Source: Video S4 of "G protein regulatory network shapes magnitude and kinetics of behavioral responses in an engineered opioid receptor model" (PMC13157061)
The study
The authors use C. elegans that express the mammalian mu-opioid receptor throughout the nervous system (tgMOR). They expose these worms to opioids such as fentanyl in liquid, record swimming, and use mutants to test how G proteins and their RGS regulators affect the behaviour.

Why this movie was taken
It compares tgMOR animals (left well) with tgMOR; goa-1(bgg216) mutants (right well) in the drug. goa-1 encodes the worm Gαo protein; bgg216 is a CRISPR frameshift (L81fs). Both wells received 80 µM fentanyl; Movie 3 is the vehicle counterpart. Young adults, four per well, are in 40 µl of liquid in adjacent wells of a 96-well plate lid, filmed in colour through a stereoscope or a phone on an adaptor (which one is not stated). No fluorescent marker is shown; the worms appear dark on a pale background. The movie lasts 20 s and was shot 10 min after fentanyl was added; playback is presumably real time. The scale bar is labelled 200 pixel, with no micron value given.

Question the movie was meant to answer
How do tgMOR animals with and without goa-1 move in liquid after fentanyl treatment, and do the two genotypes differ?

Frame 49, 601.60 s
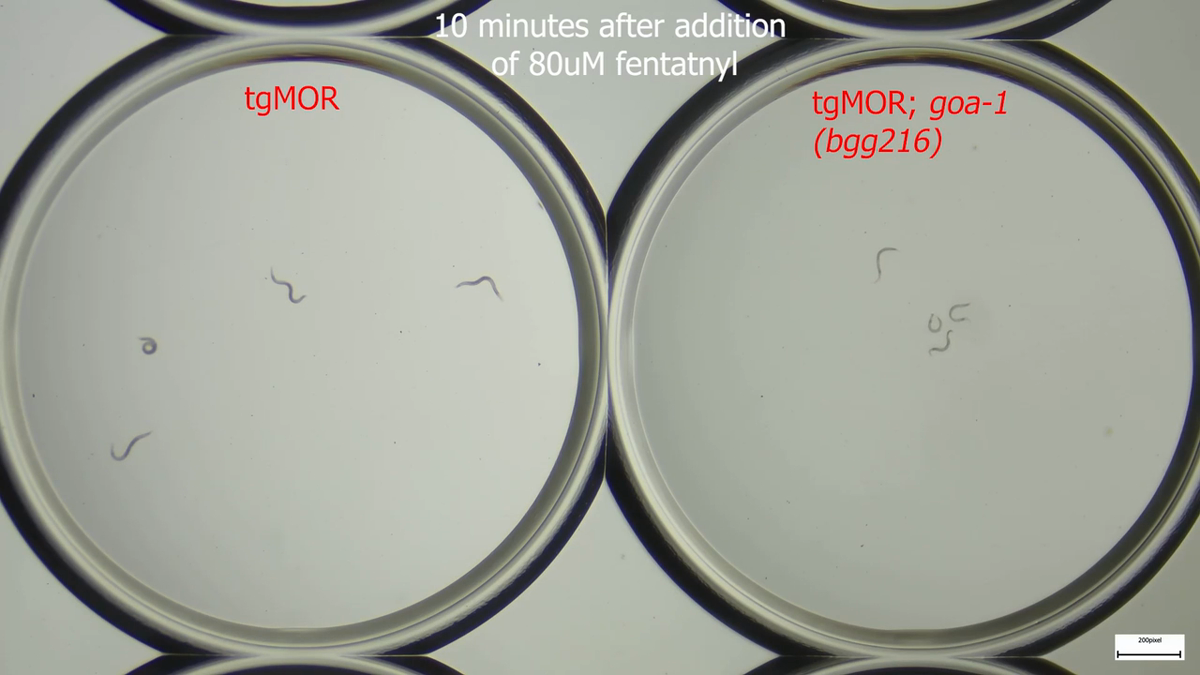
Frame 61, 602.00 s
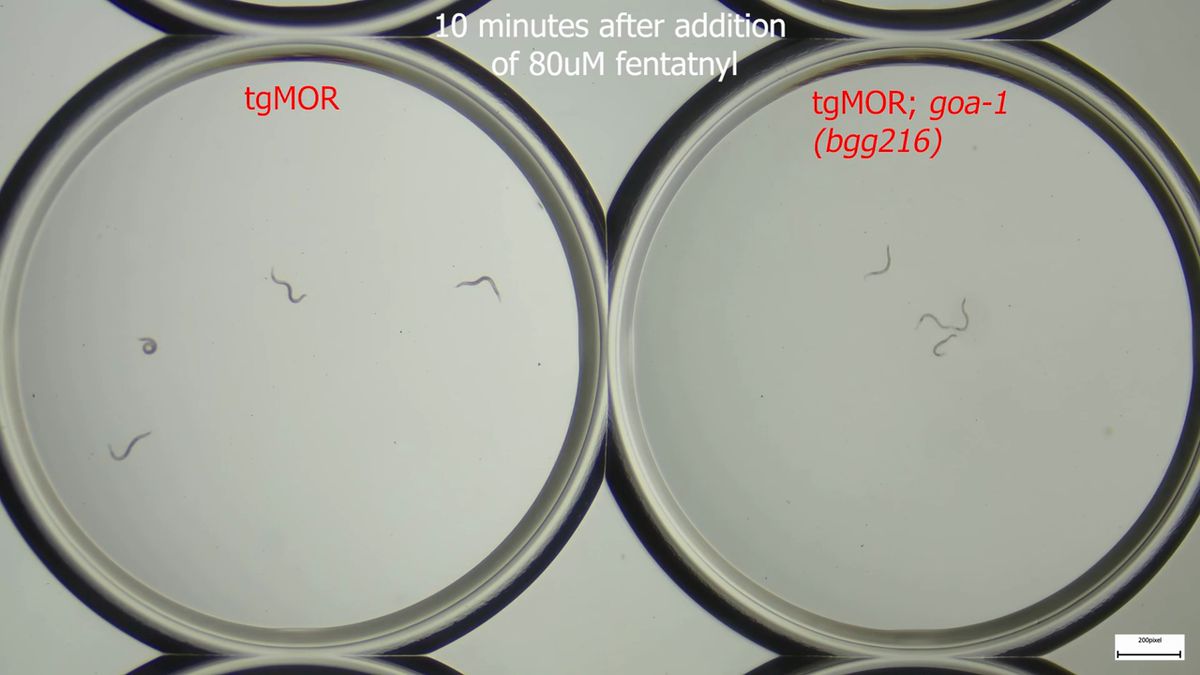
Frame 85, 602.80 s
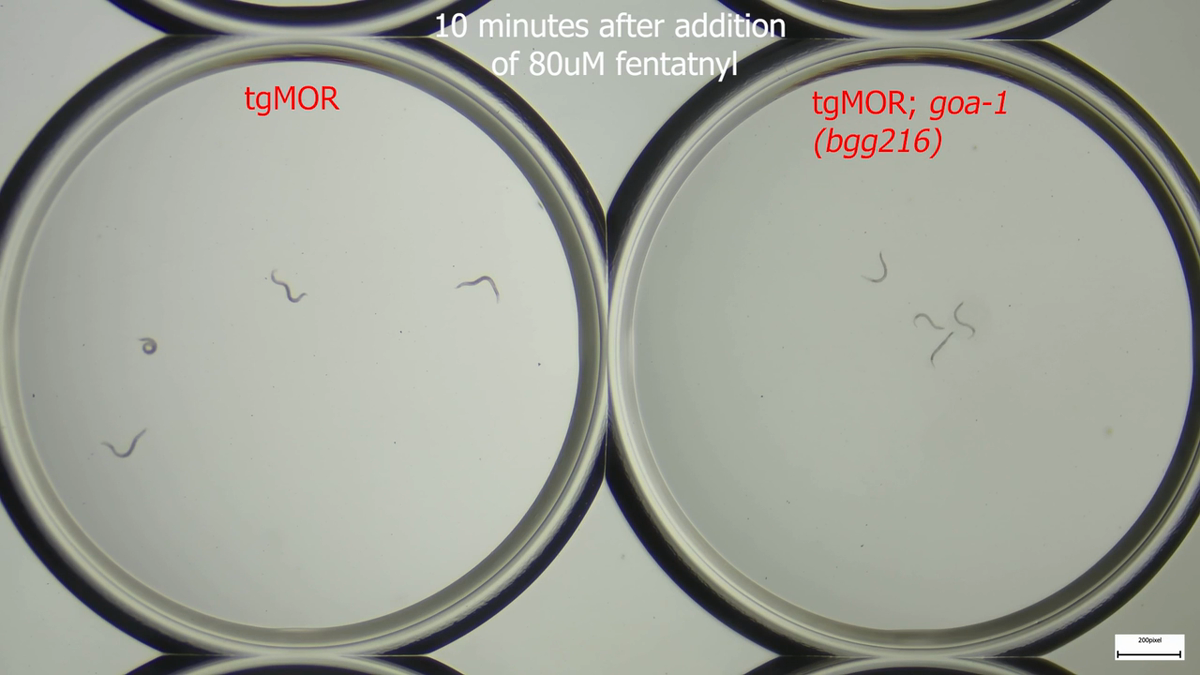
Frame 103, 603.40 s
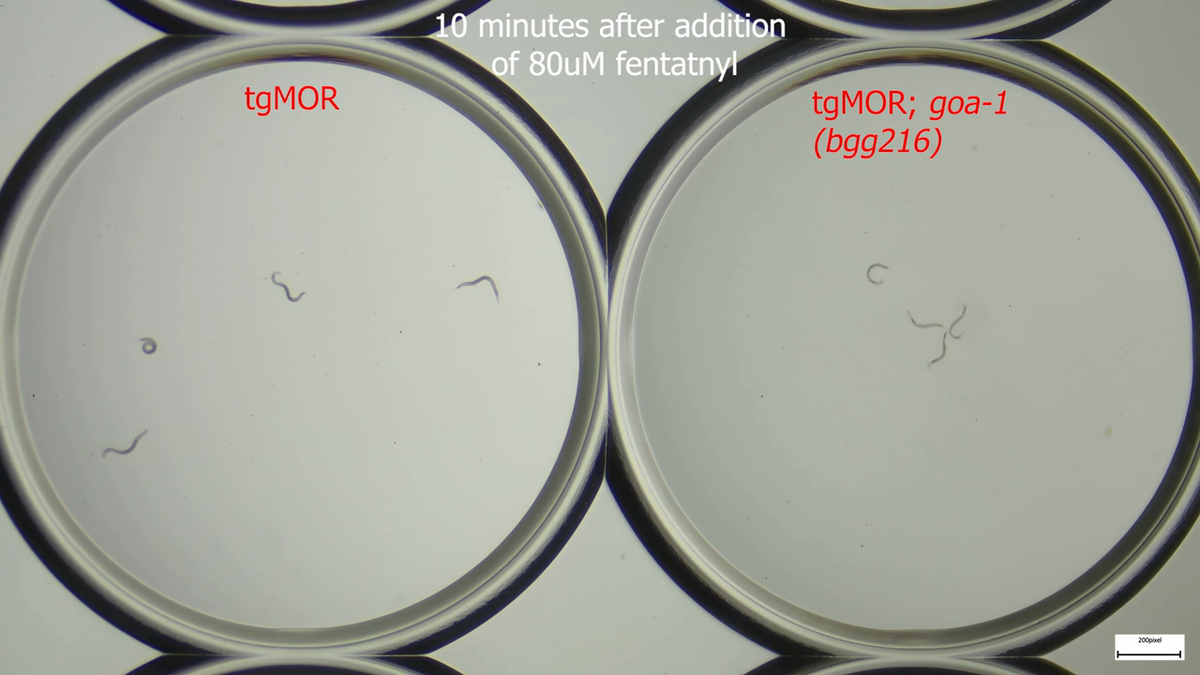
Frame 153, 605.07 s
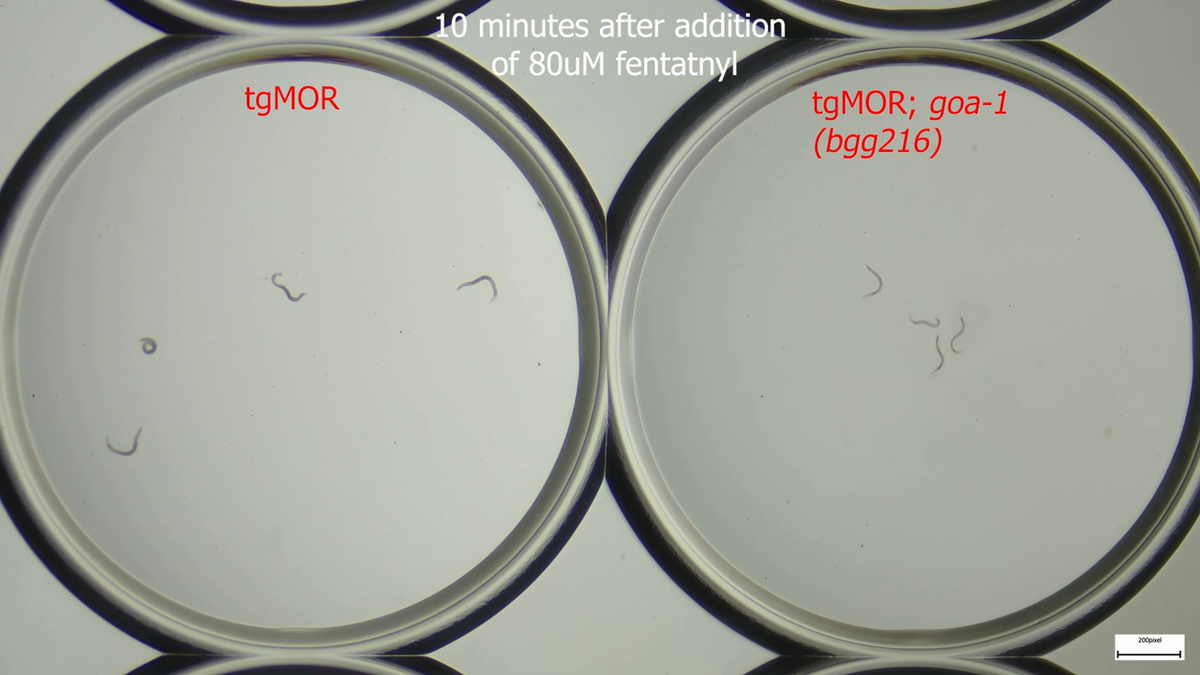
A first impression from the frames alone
A fentanyl-treated tgMOR worm makes one slow, end-restricted side-to-side alternation of about 3 s. Seen: the hooked end unbends, crosses to the opposite side by about 603.4 s and returns by about 604.5 s, while the rest of the body follows little and the bend stops near mid-body. Established: C. elegans crawls at a much lower frequency than it swims, and B-type motor neurons pass bends along the body during forward movement. Inference: the drug may not abolish dorsal-ventral switching. It may slow a local oscillator toward crawl-like timing and uncouple it from the next segments, so frequency and propagation fail separately from contractility. Only one full alternation in one animal supports this.

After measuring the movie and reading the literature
Fentanyl-slowed worms swing one end without swimming
In two of three opioid-slowed worms whose outline could be followed, one end swung from side to side while the middle of the body never changed its bend direction, although in one of the two an earlier bend did creep along the body.

Tests that would settle this are missing: the moving end could not be identified as head or tail, and a drug-free pausing control is nearly absent, with one brief pause in Movie 3 and none evident in Movie 5. What follows describes movement; its cause is untested.

The paper calls tgMOR worms in fentanyl paralysed or reduced in activity and plots speed. I traced midlines and measured curvature along the body.

The reported swing is real. In the target worm the end changes bend direction at 602.53 and 604.13 s, the only changes in 20 s, far above tracing noise. The new bend is strong at 0.1 body length and gone by 0.35-0.40, so it reaches about a third of the body. A second tgMOR worm, not noted before, changes end direction four times with nothing crossing zero between 0.25 and 0.5 body length. The third traceable worm shows no such swing. The count is therefore 2 of 3, with the coiled fourth untraceable.

Two parts of the first description fail. The body of the target worm does follow: its older bend moves from 0.16 to 0.55 body length by 606 s, stalls, and reaches 0.80 at 620 s. And there is one alternation in that worm, not a 3 s rhythm; its later end movements go to the same side.

Movie 6 is mixed. One of three traced egl-10 worms in fentanyl swings one end without a mid-body change; another passes slow bends to about 0.6 body length, and a third, with many rejected frames, seems to as well. None of the four tgMOR worms there shows it; one swims with clean 1.4 Hz waves, which shows that the tracer sees normal travel.

The likeliest reading is incomplete, intermittent paralysis, in which bends arise rarely and pass on slowly and unreliably. Uniform slowing is a serious rival: at the older bend's fastest speed, a 1.6 s bend would spread only about 0.27 body length. Ordinary end movement during a pause is not excluded. A crawl-like gait switch has no support, and separate failure of rhythm and propagation is possible but not shown.

The nearest work I opened shows head oscillation that fails to travel after interneuron ablation, slow uncoupled head rhythm, and head-only movement as a scoring category in serotonin paralysis in liquid. What remains new is only the opioid setting: a new case of a known kind. Curvature analysis of existing recordings, with vehicle pauses as control, would be the cheap next test.

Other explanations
1. One uniformly slowed body wave, its short half-cycle cancelled before it travels (about 0.2). For: the old bend moved about 0.17 L/s in 602-603 s, so a 1.6 s bend would spread about 0.27 L, near the 0.25-0.35 L seen; slow travelling bends in R2. Against: the old bend stalled for 6 s; in the second tgMOR worm the end stayed bent to one side for many seconds (about 605-609 s) without moving the mid-body bend. 2. Ordinary head movement of a pausing worm, not drug-specific (about 0.15). For: a published liquid assay counts quiescence 'irrespective of movement of the nose/head' in worms without drug. Against: the one vehicle pause shows only slight end motion, then spreading bends. Cannot be excluded on one pause. 3. Tail flick or reversal onset (about 0.04): end identity unknown. 4. Switch to crawl-like gait (about 0.01): no sustained rhythm. 5. Drift, splice or tracing error: rejected.

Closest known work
Nearest: PMC5780044 (eLife 2018 29915; passages opened): without premotor interneurons 'head oscillations persist but fail to propagate along the body'. Same: one end moves, body bend stalled. Differs: cell ablation, no opioid, end identified as head. PMC5780042 (eLife 2018 29913; passages opened): head and body can oscillate separately and the head slows when uncoupled. Differs: optogenetics or lesions; faster tail often seen, not here. PMC7252333 (passages opened): in serotonin paralysis in liquid, animals 'showing only movements of the head' are scored as not moving. Same: residual local movement in drug paralysis in liquid. Differs: serotonin, no kinematics. PMC2834598 (passages opened): quiescence in liquid scored irrespective of head movement, no drug. PMC4646455 (abstract only): receptor affecting quiescence and posture. What is left as new: only that this known pattern occurs in mu-opioid-receptor worms in fentanyl. No earlier tgMOR paper was returned by three searches, though the source cites some, and those were not read.

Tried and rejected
First tracing seeds omitted a crop offset, redone. The coiled worm, Movie 6 R4, Movie 3 wall and coiled worms, and most of Movie 2 were excluded: wrong lengths or many rejected frames. Telling head from tail by darkness and width failed. A sustained 3 s rhythm was sought and not found. Strict one-end movement in the target worm rejected. My first version overlooked the second tgMOR worm; it was then counted and looked at. Looked for pausing vehicle worms in Movie 5; none evident at the stills' spacing, and not traced. Movie 1 not opened.

